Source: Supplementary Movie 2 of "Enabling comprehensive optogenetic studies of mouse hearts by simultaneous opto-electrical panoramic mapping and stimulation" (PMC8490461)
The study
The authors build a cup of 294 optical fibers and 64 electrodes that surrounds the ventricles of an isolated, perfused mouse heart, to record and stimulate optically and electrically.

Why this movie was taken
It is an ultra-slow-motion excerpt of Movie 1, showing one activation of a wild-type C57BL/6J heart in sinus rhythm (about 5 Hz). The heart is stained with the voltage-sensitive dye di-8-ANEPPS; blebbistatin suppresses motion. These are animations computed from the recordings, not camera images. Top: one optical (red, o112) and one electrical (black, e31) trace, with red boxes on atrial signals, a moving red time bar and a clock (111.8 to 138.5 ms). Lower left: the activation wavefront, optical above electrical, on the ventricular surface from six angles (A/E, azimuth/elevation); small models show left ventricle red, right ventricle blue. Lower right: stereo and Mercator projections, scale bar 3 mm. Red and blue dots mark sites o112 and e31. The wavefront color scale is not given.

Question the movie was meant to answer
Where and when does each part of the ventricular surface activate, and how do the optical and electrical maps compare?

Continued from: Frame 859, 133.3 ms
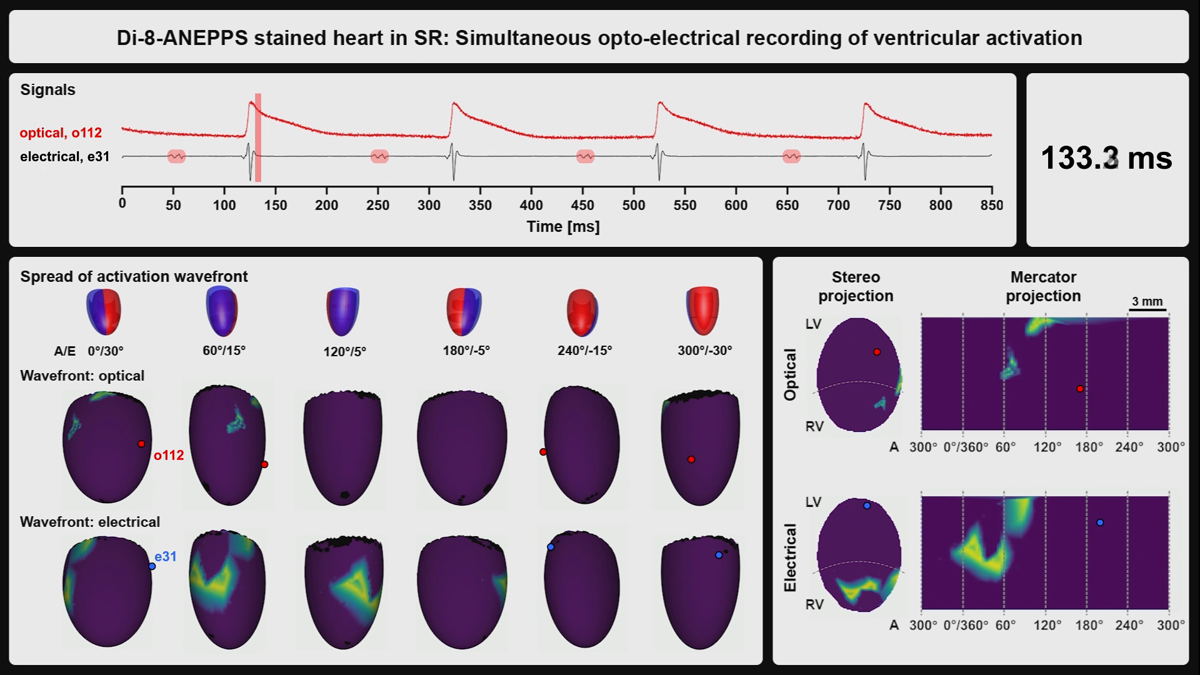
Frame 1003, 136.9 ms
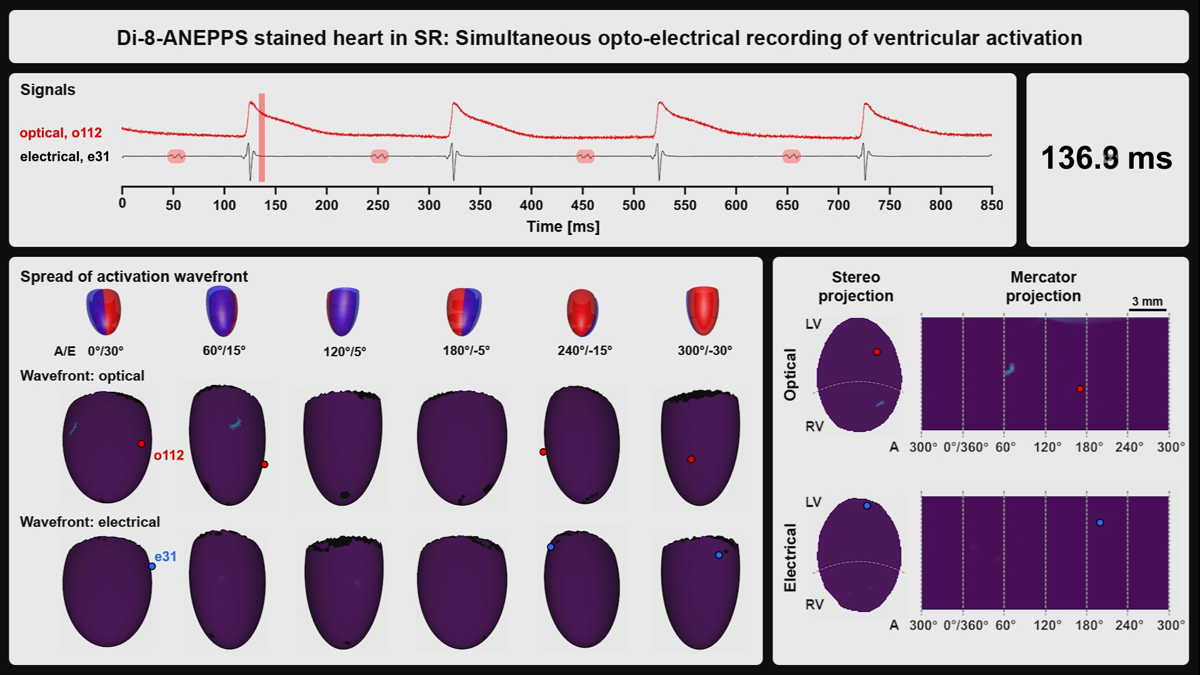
No territory is newly activating by now; both maps show only the tails of the latest sites. Each site stays visible for about 3 ms after it fires, so signals fading in place at 135 to 137 ms come from muscle that activated at about 132 to 134 ms. Electrical activity fades first at the basal border, then on the RV mid-wall, where the fronts met, shrinking to two barely detectable spots by 136.9 ms. With no waiting muscle left, these fronts have nowhere to go, so their fading in place is expected.

The dye leaves only a sliver on the upper RV wall and a faint film at the basal edge. The film runs along the LV base above o112. It could be a thin band of late LV muscle, but it lies at the rim of the sampled surface and stays weak, so poor sampling is at least as likely. The sliver is the only optical site that peaked after the basal pocket, at about 135 ms, and its size of about a millimetre suggests only one or a few fibers.

The o112 trace has dropped to about 70% of its peak and now falls more slowly than just after the peak. Those myocytes are repolarising, a process this activation map does not show.

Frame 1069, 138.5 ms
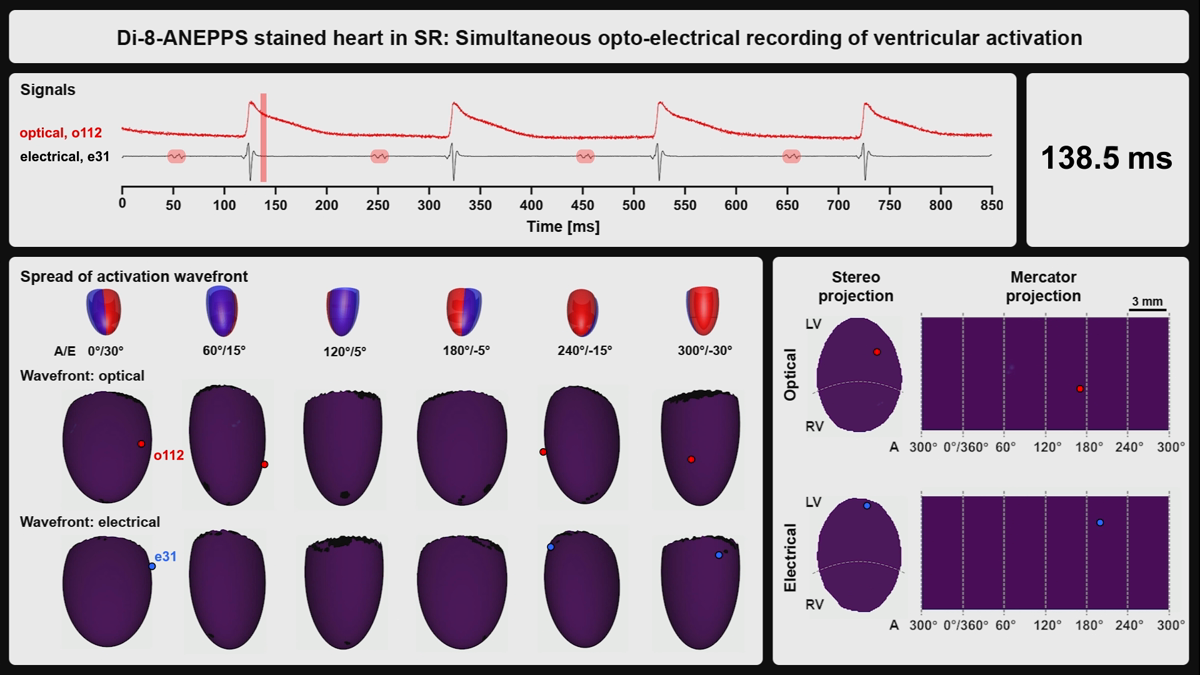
Ventricular activation is over: the electrical map is blank by about 137.1 ms and the basal film of dye signal is gone by about 138.0 ms. Allowing for the display's roughly 3 ms tail, the last substantial muscle fired at about 133 to 134 ms, some 10 to 12 ms after the first. The upper RV sliver dims in place to a barely visible trace. It is at most about 1 mm long, and in the longer recording of this heart it fires late in three of four beats but about 6 ms earlier in the fourth. A fiber with unreliable timing is therefore likelier than late RV muscle.

Across the beat, the methods agree best on the LV sequence: wall, then base, then the late wall. They disagree on where the LV starts, and above all on the RV. There the dye shows early activation running toward the apex, and the electrodes a late front running from the apex and borders into the mid-wall.

The quiet maps do not mean resting cells. The o112 trace is still at about two thirds of its peak, so those myocytes are repolarising and probably largely refractory. The traces show the next atrial signal only at about 250 ms.

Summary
The sinus impulse crosses the atria, pauses in the AV node, then normally runs down the His-Purkinje system to the inner ventricular walls and crosses the muscle to the surface. Here the atrial signal comes at about 53 ms. The maps show each site for about 3 ms before and after its activation, with the same curve everywhere and in both recordings, so peak brightness gives the activation time and the fading reports neither repolarisation nor channel inactivation. Electrically, the surface first activates at about 121.8 ms in the apical LV wall and then along a band onto the RV flank. Optically, it starts at about 123.1 ms just basal to o112, with the RV base 0.3 to 0.5 ms behind. The LV base follows at about 124 to 125 ms. On the RV the dye shows activation running down to the apex by about 127.3 ms. The late LV wall fires almost as one block near 128.3 ms, and a small basal area at one interventricular border last, near 133 ms. Meanwhile o112 begins to repolarise. Broad areas fire faster than surface conduction allows, so much of the surface is probably reached from within the wall.

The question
Largely answered for the LV, but not for the RV. Optically, about 90% of the surface activates between 123.6 and 128.6 ms; electrically, the same share takes from 122.8 to 131.9 ms. Both methods show the LV order of wall, base and late wall (frames at 123.6, 125.2 and 128.8 ms), with late-wall times within a few tenths of a millisecond on average. They differ at the start, which the electrodes place nearer the apex and about 1 ms earlier. They conflict on the RV: the dye has 40% fired at 124.8 ms against 6% electrically, and the electrodes show a late front from the apex and borders that meets in the mid-wall at about 133 ms. In the longer recording, both patterns repeat over four beats, so random noise is not the cause. Interpolation between 294 fibers and 64 electrodes limits local detail.

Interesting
1. The RV conflict is reproducible. The electrical front climbs from the apex at about 0.6 mm/ms, some 9 ms after the dye timed the mid-wall. Contact, mistimed deflections or a separate layer could explain it; unsure which. Compare raw electrograms and optical traces at neighbouring RV sites, rotate the heart in the cup, and pace the RV from a known point.

2. The late LV wall fires within about 1 ms over several millimetres, while its leading border moves at only about 0.3 mm/ms, near the speed of paced mouse epicardium (PMC3106008). It may be excited through the wall from a region that Purkinje fibers reach late. Moderately sure; interpolation could sharpen the border. Record with transmural needle electrodes, or repeat after chemical ablation of the endocardial Purkinje layer.

3. The o112 trace takes roughly 5 ms from foot to peak, although a single mouse myocyte normally depolarises in about 1 ms. Light may pool layers that fire in sequence: in rabbit hearts, optical upstrokes last several times longer than microelectrode ones (PMC4400155). Moderately sure; filtering is an alternative. Compare with microelectrodes at the same site and with excitation wavelengths that reach different depths.

4. About 70 ms separate the atrial signal from the first surface activation, longer than the PR interval of about 47 ms reported for isolated, undyed mouse hearts (PMC10663365), though the two are measured differently. Temperature, dye or blebbistatin could slow AV conduction. Fairly sure of the interval, unsure of the cause. Record His potentials before and after staining, then add isoproterenol or vary temperature.

